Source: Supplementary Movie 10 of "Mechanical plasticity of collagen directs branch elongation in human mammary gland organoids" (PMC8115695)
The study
The authors grow branched organoids from single primary human basal mammary epithelial cells in floating collagen type I gels, and use live imaging, inhibitors and mechanical tests to study how the branches and the surrounding collagen affect each other.

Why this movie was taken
It is the test of matrix degradation. The organoid is treated with 10 µM Marimastat, an inhibitor of matrix metalloproteinases (enzymes that cut collagen); the text indicates treatment during the branch elongation phase, with imaging started directly after adding the drug. Left panel: transmitted light view. Right panel: fluorescence of the same field, with nuclei labelled by sirDNA (white). The study embeds fluorescent tracer beads in the gel to follow its deformation; the scattered bright dots outside the organoid may be these, but this is not stated for this movie. One frame every 20 min, printed clock 0 to 1180 min. Scale bar 250 µm.

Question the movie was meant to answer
How do the branches, the cells inside them and the surrounding gel behave over time when metalloproteinases are inhibited?

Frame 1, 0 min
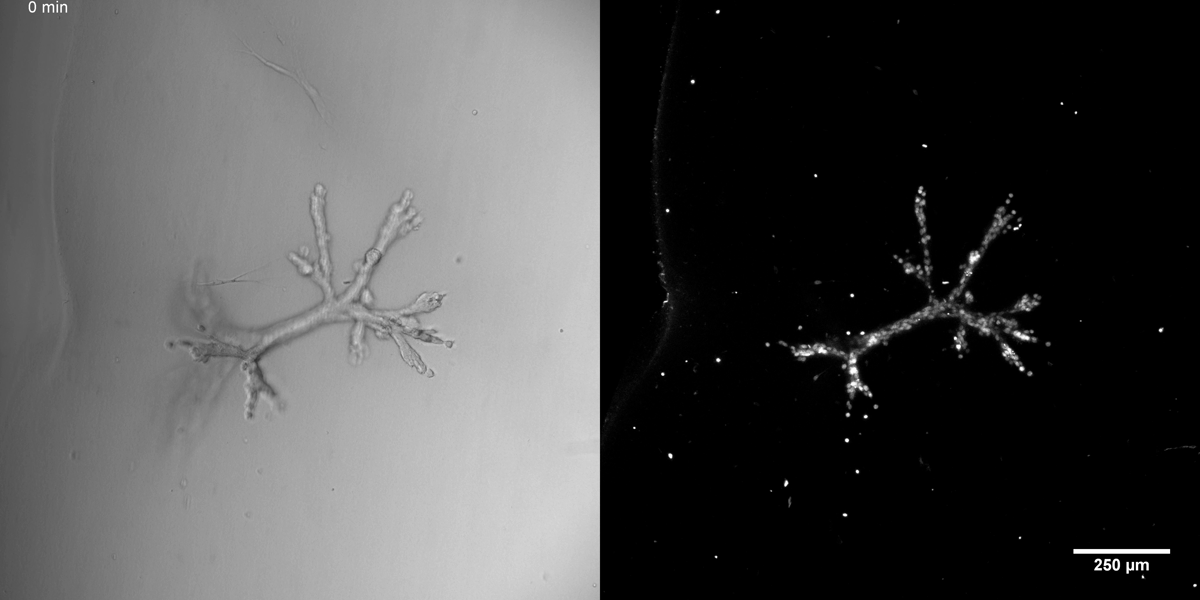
A single basal mammary epithelial cell has grown into this branched organoid, in which a trunk divides at both ends into side branches held in collagen I. In this kind of culture, cells at the branch tips grip fibres through integrins and pull with actomyosin, while cells behind them migrate and divide to supply the growing branch. Where the pores between fibres are narrower than a nucleus, invading tumour cells depend on metalloproteinases such as membrane-bound MT1-MMP to widen them, but in wide-pored collagen they do not (PMC6015082). Marimastat blocks that cutting but should leave adhesion and contractility largely intact, so the movie asks whether pulling and cell movement can still extend branches through uncut collagen.

The drug has only just been added, so this frame records the architecture built while proteolysis was active. SirDNA shows nuclei packed several across in the trunk but thinning toward some tips to near single file, as expected of slender, invasive branches in elongation. Several tips carry separated round nuclei, probably leader cells; brighter dots farther out could be beads or detached cells. A lone spindle-shaped cell also lies in the gel. Compact, very bright nuclei may be dividing or dying, which one frame cannot settle. Neither motion nor gel deformation can be judged yet.

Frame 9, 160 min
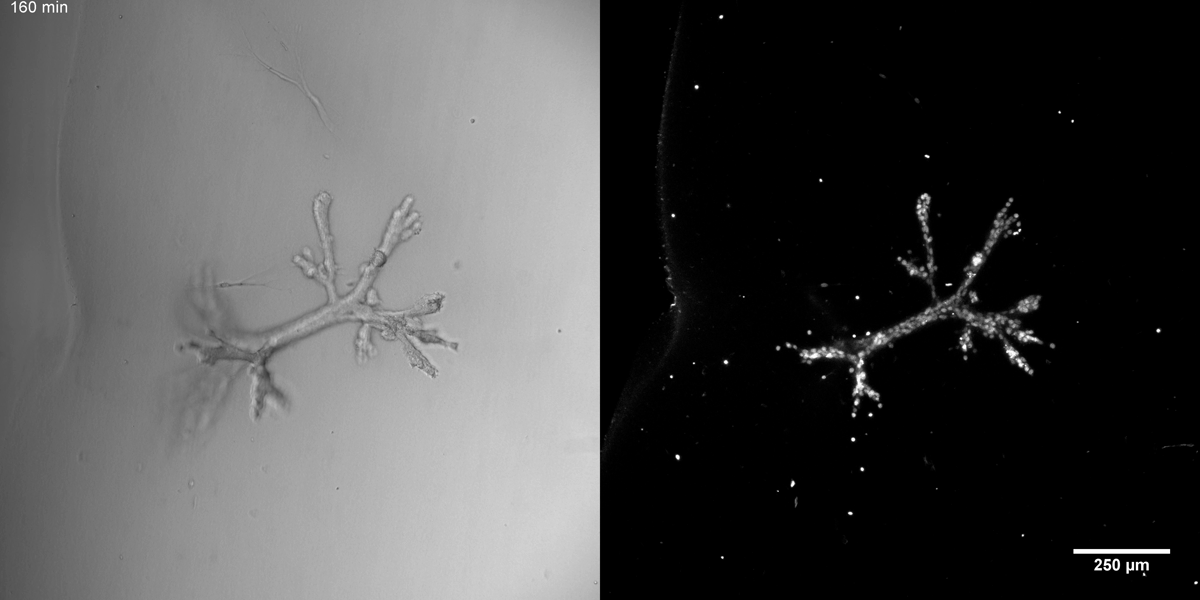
The branches have stopped advancing while the gel around them is drawn inward, which suggests that cells still pull on collagen they cannot cut. Gel markers on opposite sides have converged by about 2%, and the one beyond the long upper tip has moved roughly 25 µm closer to the organoid body. Shrinkage started near 2% per hour and fell within about an hour to roughly 0.5% per hour, without stopping. A floating gel settling after drug addition could contribute to the early burst, so contraction is likely but unproven.

Cells inside the branches move as groups. SirDNA-labelled nuclei of the upper-right branch slid some 20 to 25 µm back toward the trunk. The long upper branch first shortened by about 10 µm; from about 80 min its shaft nuclei moved outward again and gathered into a blunter, rounded tip. Probably they pile up against matrix that yields too slowly, but cells also jam at tips and turn back in untreated organoids of this kind (PMC10903482), so bunching alone does not show blocked cutting. The dots below the lower branch kept their spacing, so they are more likely beads or stationary cells than advancing leaders.

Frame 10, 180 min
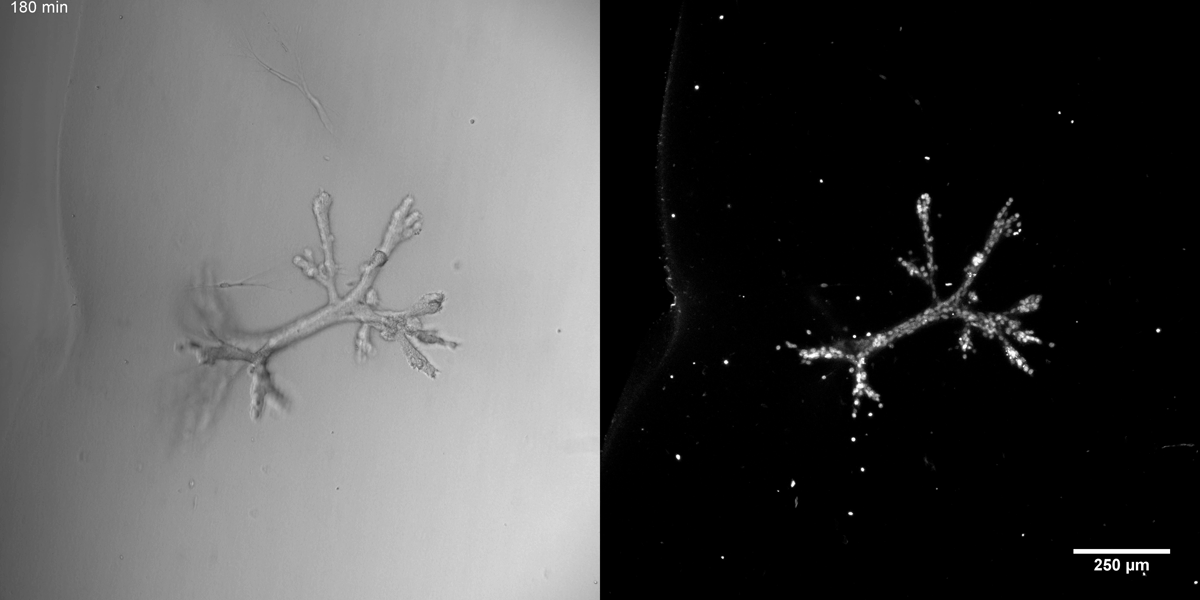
The organoid tightens its matrix only slightly over these 20 minutes, and no branch tip makes measurable headway. Gel markers converge by 0.1 to 0.2%, at most a few micrometres, yet this is still about 0.4% per hour, the same slow rate as over the preceding hour. The inward draw of the collagen has therefore slowed rather than ended, and it has not recoiled. That would fit cells that keep adding a little tension to fibres they cannot cut, but a gel that is still settling would look the same.

The trunk cells, which had been creeping toward the left-hand fork, show no net movement along the trunk in this interval; they may be pausing or about to turn. The rounded upper tip keeps its cluster of sirDNA-labelled nuclei, so the pile-up there neither grows nor disperses. Inhibitor alone cannot be credited with the lack of advance yet, since one interval is too short to separate arrested from slow elongation.

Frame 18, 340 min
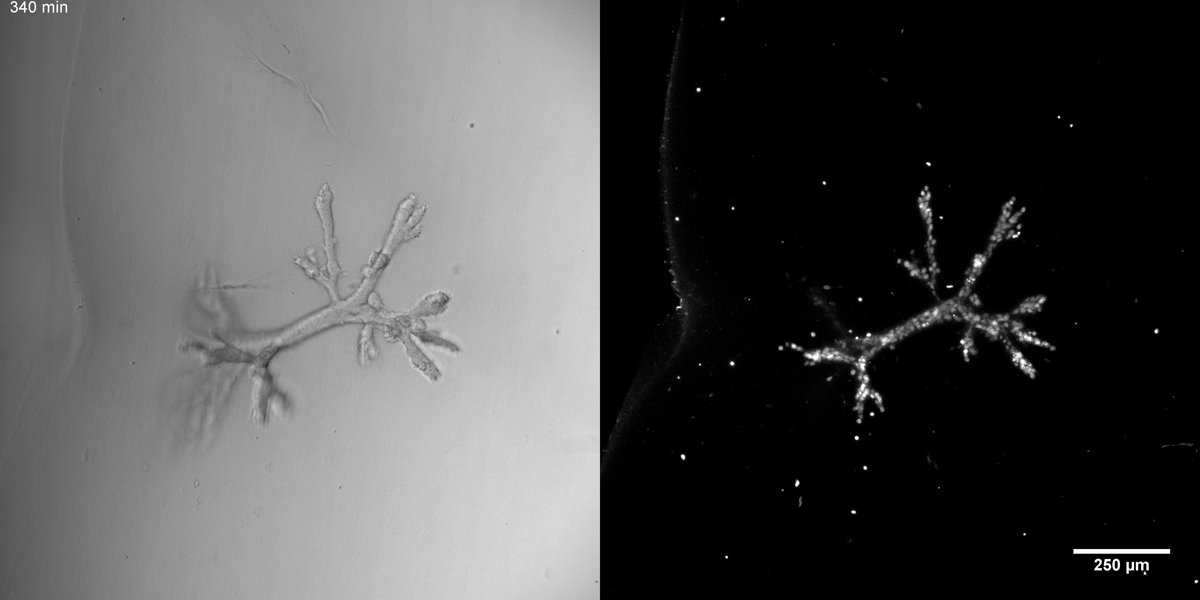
The organoid's cells now stream outward together, and several tips gain ground with them. SirDNA-labelled nuclei in the trunk, nearly still at 180 min, run toward the right-hand fork at up to about 30 µm per hour, covering roughly 50 µm, while a spot at the trunk holds its place. With this stream the long upper branch pushes its tip out by about 20 µm, mostly after 240 min, and its nuclear cluster loosens. A second finger of the upper-right branch advances by about as much as its fan of nuclei broadens, and the lower branch gains about 10 µm; the other right-hand tips barely change. The earlier "stopped" was therefore a pause.

Such collective back-and-forth runs are known from untreated organoids and persist in the first hours of Marimastat (PMC10903482), so motility survives here. The upper tip ends only about 10 µm beyond its length at 0 min; it may be re-entering a track cut before treatment, with deformable fibres or residual proteolysis as alternatives.

Gel markers meanwhile crept inward by roughly 5 to 15 µm, a convergence that uniform drift cannot explain and that favours sustained actomyosin pulling. The fainter branch now clearer at the left probably came into focus rather than grew.

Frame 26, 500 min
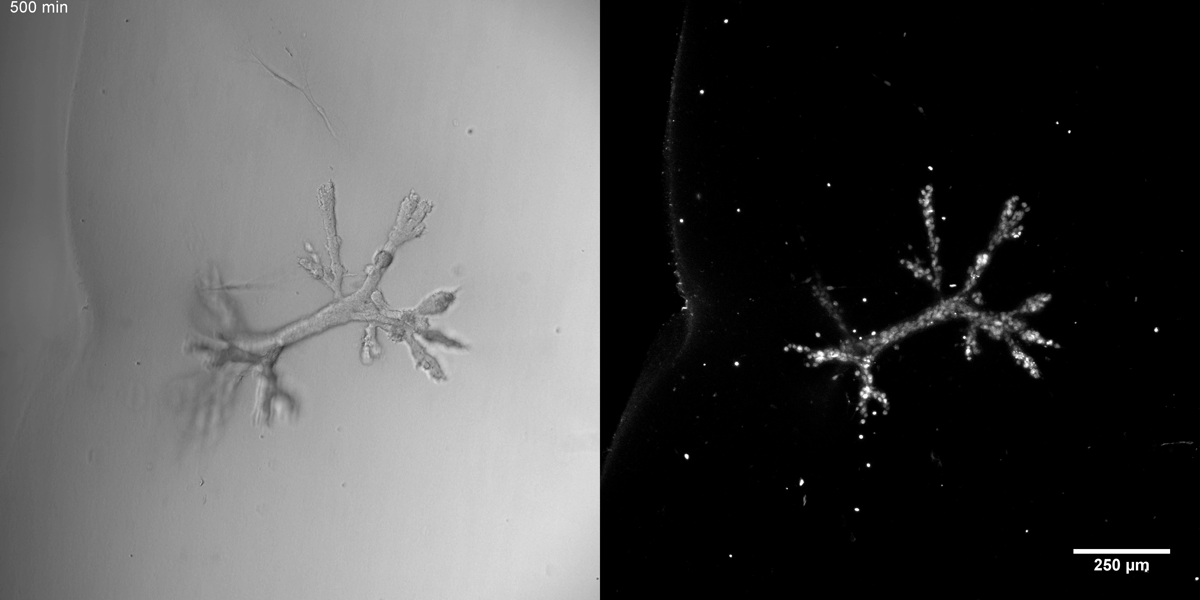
The outward stream of cells has run out, and no branch gains ground. SirDNA-labelled nuclei in the trunk slowed from about 360 min, stood nearly still around 400 to 440 min and have begun to slide back toward the left-hand fork. The long upper tip, the upper-right fingers and the lower branch stop within a few micrometres of their 340 min lengths. Probably cells arriving at tips that cannot open the matrix jam and reverse, although untreated organoids also show such reversals.

The organoid keeps tensing its collagen meanwhile. Gel markers above it moved down by about 6 to 15 µm, those below moved up and most of those at the left moved in, while those at the right held still or shifted slightly inward. This slow convergence, without recoil more than 8 h into treatment, makes one-off settling after drug addition less likely than continued actomyosin pulling. The marker ahead of the upper tip came closer mainly because the gel moved.

The fan of cells at the upper-right tip stays broad and blunt, nearly twice its width at 0 min. The compact, bright cluster behind it persists throughout, longer than mitosis usually lasts, so condensed or crowded cells fit better.

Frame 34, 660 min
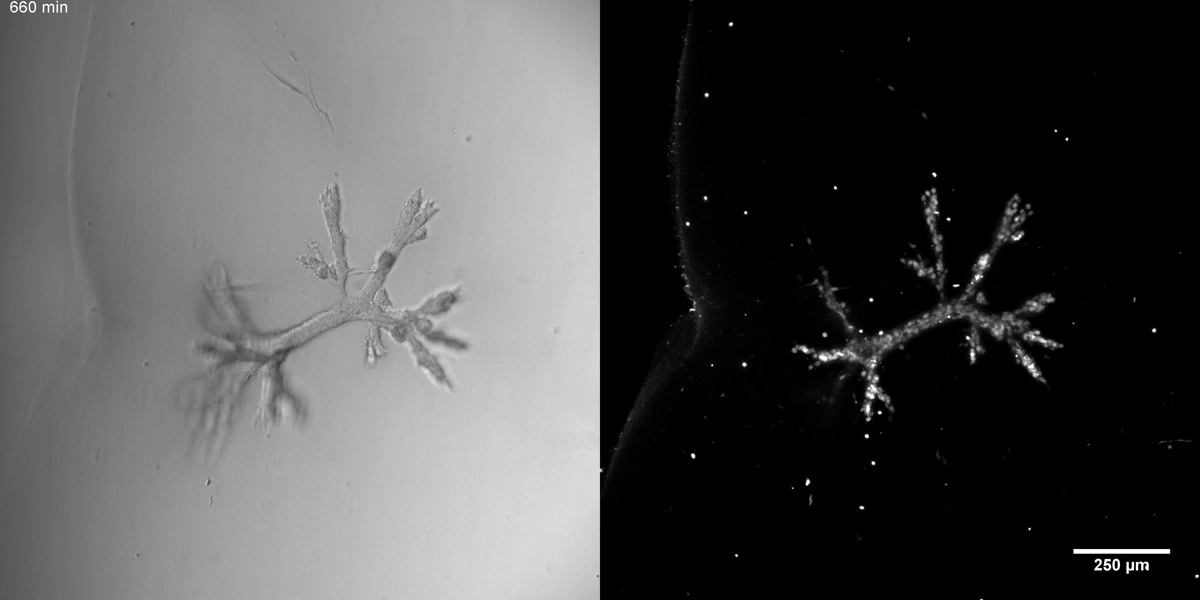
The organoid's cells now stream back from the right-hand side through the trunk, 11 h into treatment, while most branches gain no ground. SirDNA-labelled nuclei in the trunk travel about 65 µm toward the left-hand fork, at up to 30 µm per hour near 600 min, and the long upper branch shortens by several micrometres. Branch cells are therefore restrained at the tips rather than inactive.

The gel is still pulled inward. Gel markers and the gel edge beyond the left-hand branches moved in by about 15 to 20 µm, those above the upper-right branch came down by about 20 µm, markers below rose slightly, and those on the right barely moved. Part of the leftward-side motion is shared drift, but the unequal shifts still bring opposite sides together, as expected if actomyosin continues to load uncut fibres.

The lowest right-hand tip is an exception to the stall: a nucleus now sits roughly 15 µm farther out along it, mostly since 600 min, perhaps pushing along compliant or previously cut matrix.

The upper tips now look frayed and broader, possibly through protrusions, but a focal shift also sharpens the faint left branch and blurs others, so neither protrusion nor new growth is secure.

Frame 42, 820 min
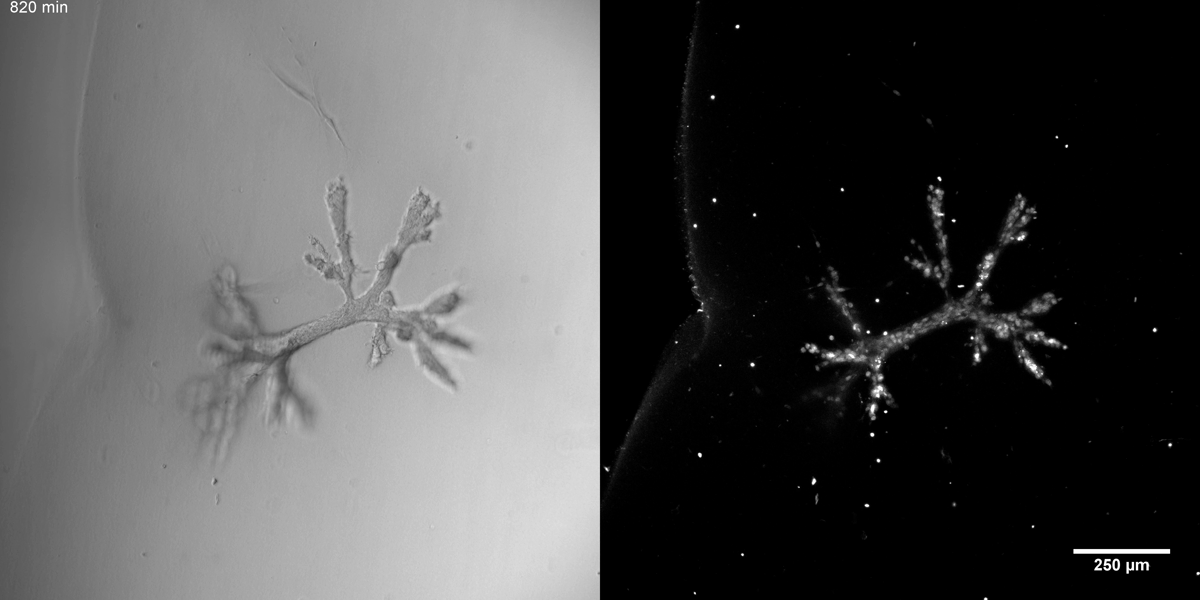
The organoid's cells reverse once more while the collagen keeps tightening nearly 14 h into treatment. SirDNA-labelled nuclei in the trunk slid a further 20 µm toward the left-hand fork, stopped near 780 min and have begun to move back toward the right.

Much of the rightward movement of the gel is shared drift. Beyond that drift, left-hand markers moved up to about 9 µm farther inward and right-hand ones about as much, those above came down by about 10 to 15 µm and those below rose slightly, again without recoil. This fits continuing actomyosin tension on fibres that cannot be cut, although slow gel compaction could add to it.

The long upper branch is the only one to gain. Its tip moved outward by about 10 µm, mostly after 740 min, while the marker just ahead came inward and now nearly touches it. The tip is more club-shaped than its shaft and its outline looks smoother, though a focus shift contributes, so earlier protrusions may be blurred rather than lost. Probably cells crowd forward and push compliant gel or reoccupy an old track. The lower right-hand tip holds the ground it gained but adds no more.

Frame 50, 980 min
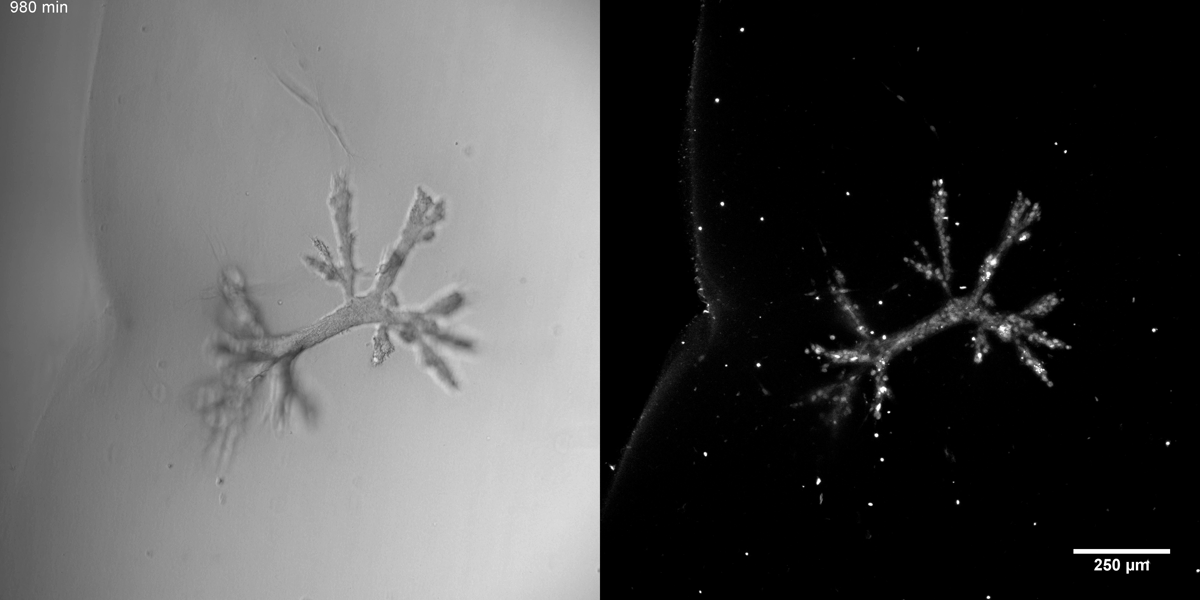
The organoid's cells stream toward the right-hand fork again, faster than before, as the collagen goes on tightening after 16 h. SirDNA-labelled nuclei in the trunk cover about 75 µm in this interval, reaching roughly 40 µm per hour near 900 min, so metalloproteinase inhibition has not yet immobilised them.

The stream brings little elongation. The long upper branch gained about 10 µm, and its tip now overlaps the marker that lay just ahead. Its shaft has thickened instead, the column of nuclei widening from about 23 to 31 µm while the tip kept its width. Probably cells pushed into a branch that cannot lengthen fill it sideways, by migration, division or both.

With shared drift set aside, gel markers on the left and right each moved in by roughly 6 to 11 µm, those above came down by up to about 15 µm and those below rose slightly. Nothing recoils, as expected if actomyosin keeps loading uncut fibres, although passive compaction cannot be excluded. The spindle-shaped cell beyond the upper tip was carried about 20 µm toward the organoid with this gel, and its near end now lies about 40 µm from the tip. The clearer nuclei in the deep lower-left branch suggest it shifted into focus, not that it grew.

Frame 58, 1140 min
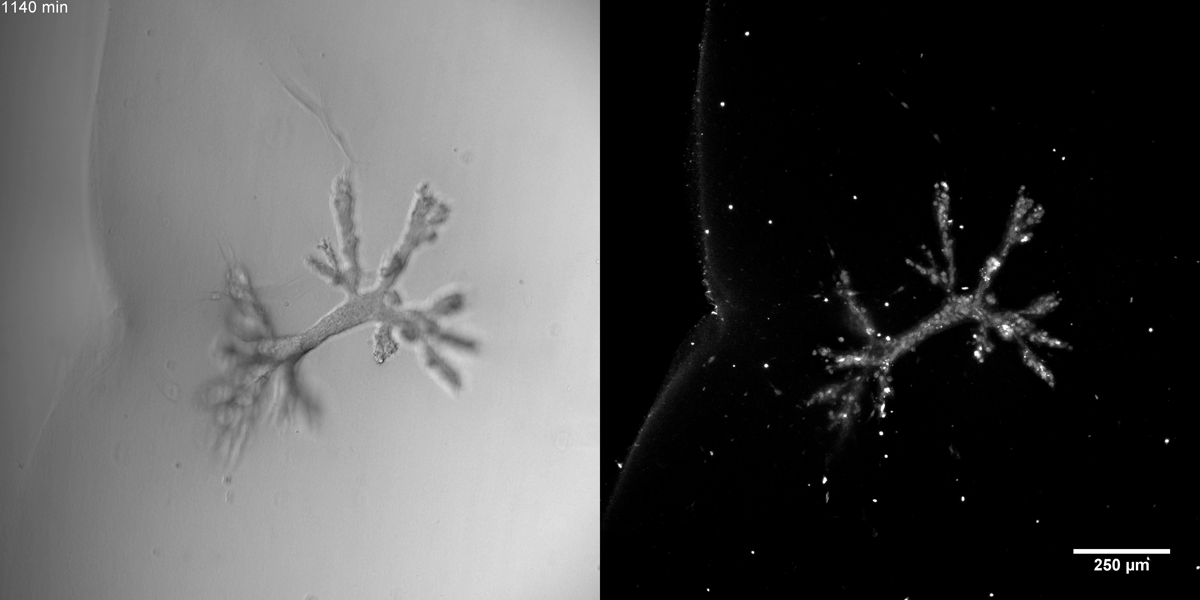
The organoid compacts its collagen faster again, 19 h into treatment, but no branch advances through it. With shared drift set aside, gel markers moved inward by about 10 µm on the left and below and by 15 to 20 µm on the right and above, a shrinkage near 0.8% per hour, the quickest since the first hours. This still fits actomyosin loading uncut fibres, without ruling out passive compaction.

The trunk cells keep streaming toward the right-hand fork but slow down, covering about 40 µm. The long upper tip, which had been gaining ground, is now only carried along and slips back a little, so bursts of advance at this tip have again faded. The spindle-shaped cell beyond it, which carries a sirDNA-labelled nucleus of its own, came closer, leaving roughly 25 µm between its near end and the tip. The matrix between them is probably being compressed.

Fine spikes are clearer around the upper left branch, probably leader-cell protrusions or slender cells probing the collagen. Elongated nuclei and faint spikes already lay there, and focus has shifted, so new invasion is unproven.

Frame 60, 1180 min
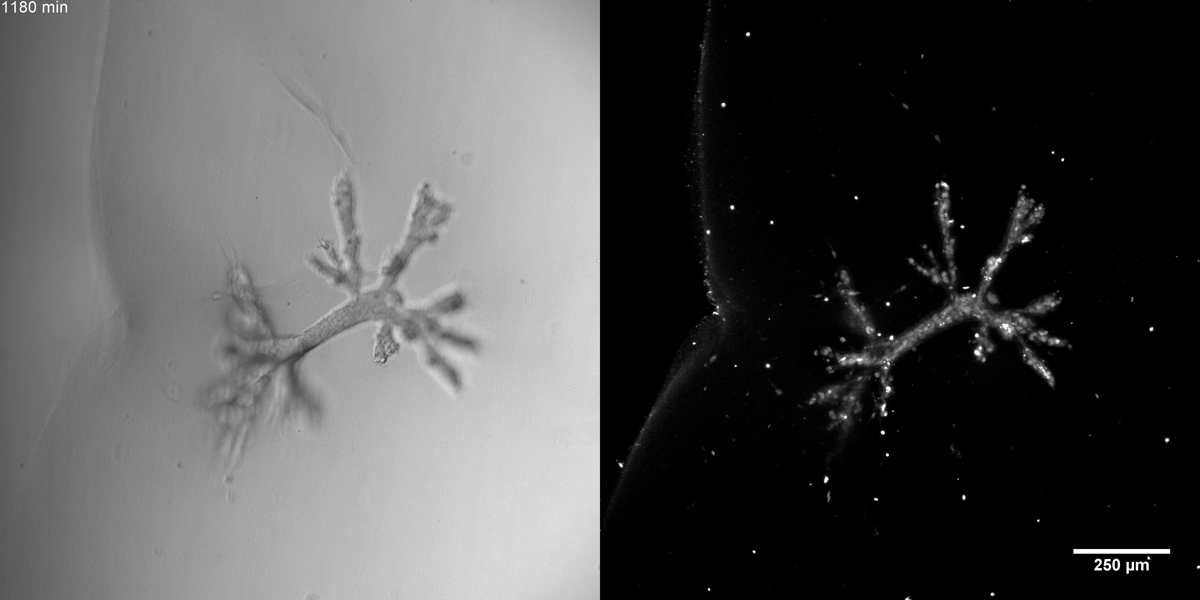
The organoid ends the movie nearly 20 h into treatment still tightening its collagen, while its cells have almost stopped streaming. Most gel markers shift by only about 3 µm in these last 40 min, but this is 0.3 to 0.4% and matches the average rate of the whole movie. Nothing springs back, and no branch tip gains ground. SirDNA-labelled nuclei in the trunk now move only a few micrometres; cells in similar organoids slow after 15 to 20 h of Marimastat (PMC10903482), but earlier pauses here were turning points, so a lasting halt is unproven.

The spikes around the upper left branch persist without lengthening. Branches remain intact, so the weak elongation does not look like wholesale cell death.

Across the movie, tips ended within about 20 µm of their starting lengths relative to the trunk, whereas several branches thickened: the column of nuclei in the long upper shaft roughly doubled to about 35 µm and that in the trunk widened by about a third. This suggests that pulling and cell movement largely survive metalloproteinase inhibition, whereas sustained elongation probably needs collagen cutting, so cells supplied to a blocked branch widen it. Without a matched untreated organoid or a force measurement here, that remains an inference.

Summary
Cells at organoid tips normally grip collagen and pull with actomyosin, while cells behind migrate and divide to lengthen the branch; metalloproteinases probably open the path. With Marimastat present, this organoid kept its branched form while collagen drew in around it. Separation between gel markers above and below fell from about 1130 µm at 0 min to 1100 at 180, 1035 at 660, 990 at 980 and 955 at 1180, roughly 15% in total; left-right separations fell by 9 to 15%. After a faster first hour, compaction ran at about 0.5% per hour or a little more until the end.

Branches gained little length. Relative to the trunk, the long upper tip retreated by about 10 µm, advanced to some 30 µm beyond its start by 980 min and ended about 20 µm beyond; other tips ended within about 10 µm. Branches thickened instead. The column of sirDNA-labelled nuclei widened from about 18 to 35 µm in the upper shaft and from 34 to 46 µm in mid-trunk. Focus changes and dye uptake may add to this, but isolated markers near the branches did not broaden.

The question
The movie answers largely. Elongation stalls (compare 0, 340, 980 and 1180 min) while branches thicken. Cells stay mobile: trunk nuclei stream together, leftward to about 180 min, rightward to about 440, leftward to about 780 and rightward again, at peaks of 30 to 40 µm per hour, nearly stopping by 1180. The gel converges without visible recoil, consistent with retained contractility. In the study's untreated growth movie (Supplementary Movie 1), one branch lengthened by roughly 100 µm in 22 h, passing gel beads, though organoid and magnification differ. A companion study also found stalled elongation and slowing cells after 15 to 20 h of Marimastat (PMC10903482). Missing are a matched control, confirmation of protease inhibition and a force release test.

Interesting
First, compaction centres on the organoid: markers within about 500 µm of the trunk mostly came 10 to 20% closer, those beyond 900 µm about 5 to 10%. With shared drift removed, the gel edge nearest the organoid moved in by about 75 µm, roughly twice as far as the edge farther up. This favours cell pulling over uniform settling, while the organoid's own left-right span fell only about 5%. Confidence is moderate, since depth is not measured. Three-dimensional marker tracking with laser cuts or myosin inhibition would test it.

Second, advances of the upper and upper-right tips by 340 min, and of the upper tip again by 980, coincide with streams toward the right-hand fork, and the tips stall when the stream turns. Cell supply may push tips until they jam. The timing is clear but few cycles were seen; tracking single cells with and without inhibitor would test it.

Third, the spindle-shaped structure beyond the upper tip contains a nucleus, so it is a cell. Its near end lay about 150 µm from the tip and closed to about 30 µm, and a gel marker about 110 µm ahead of the tip came to overlap it. Collagen may be compacted between two pulling partners, or the cell may be carried passively. Mutual pulling is a guess; fibre imaging and ablation of either partner would test it.

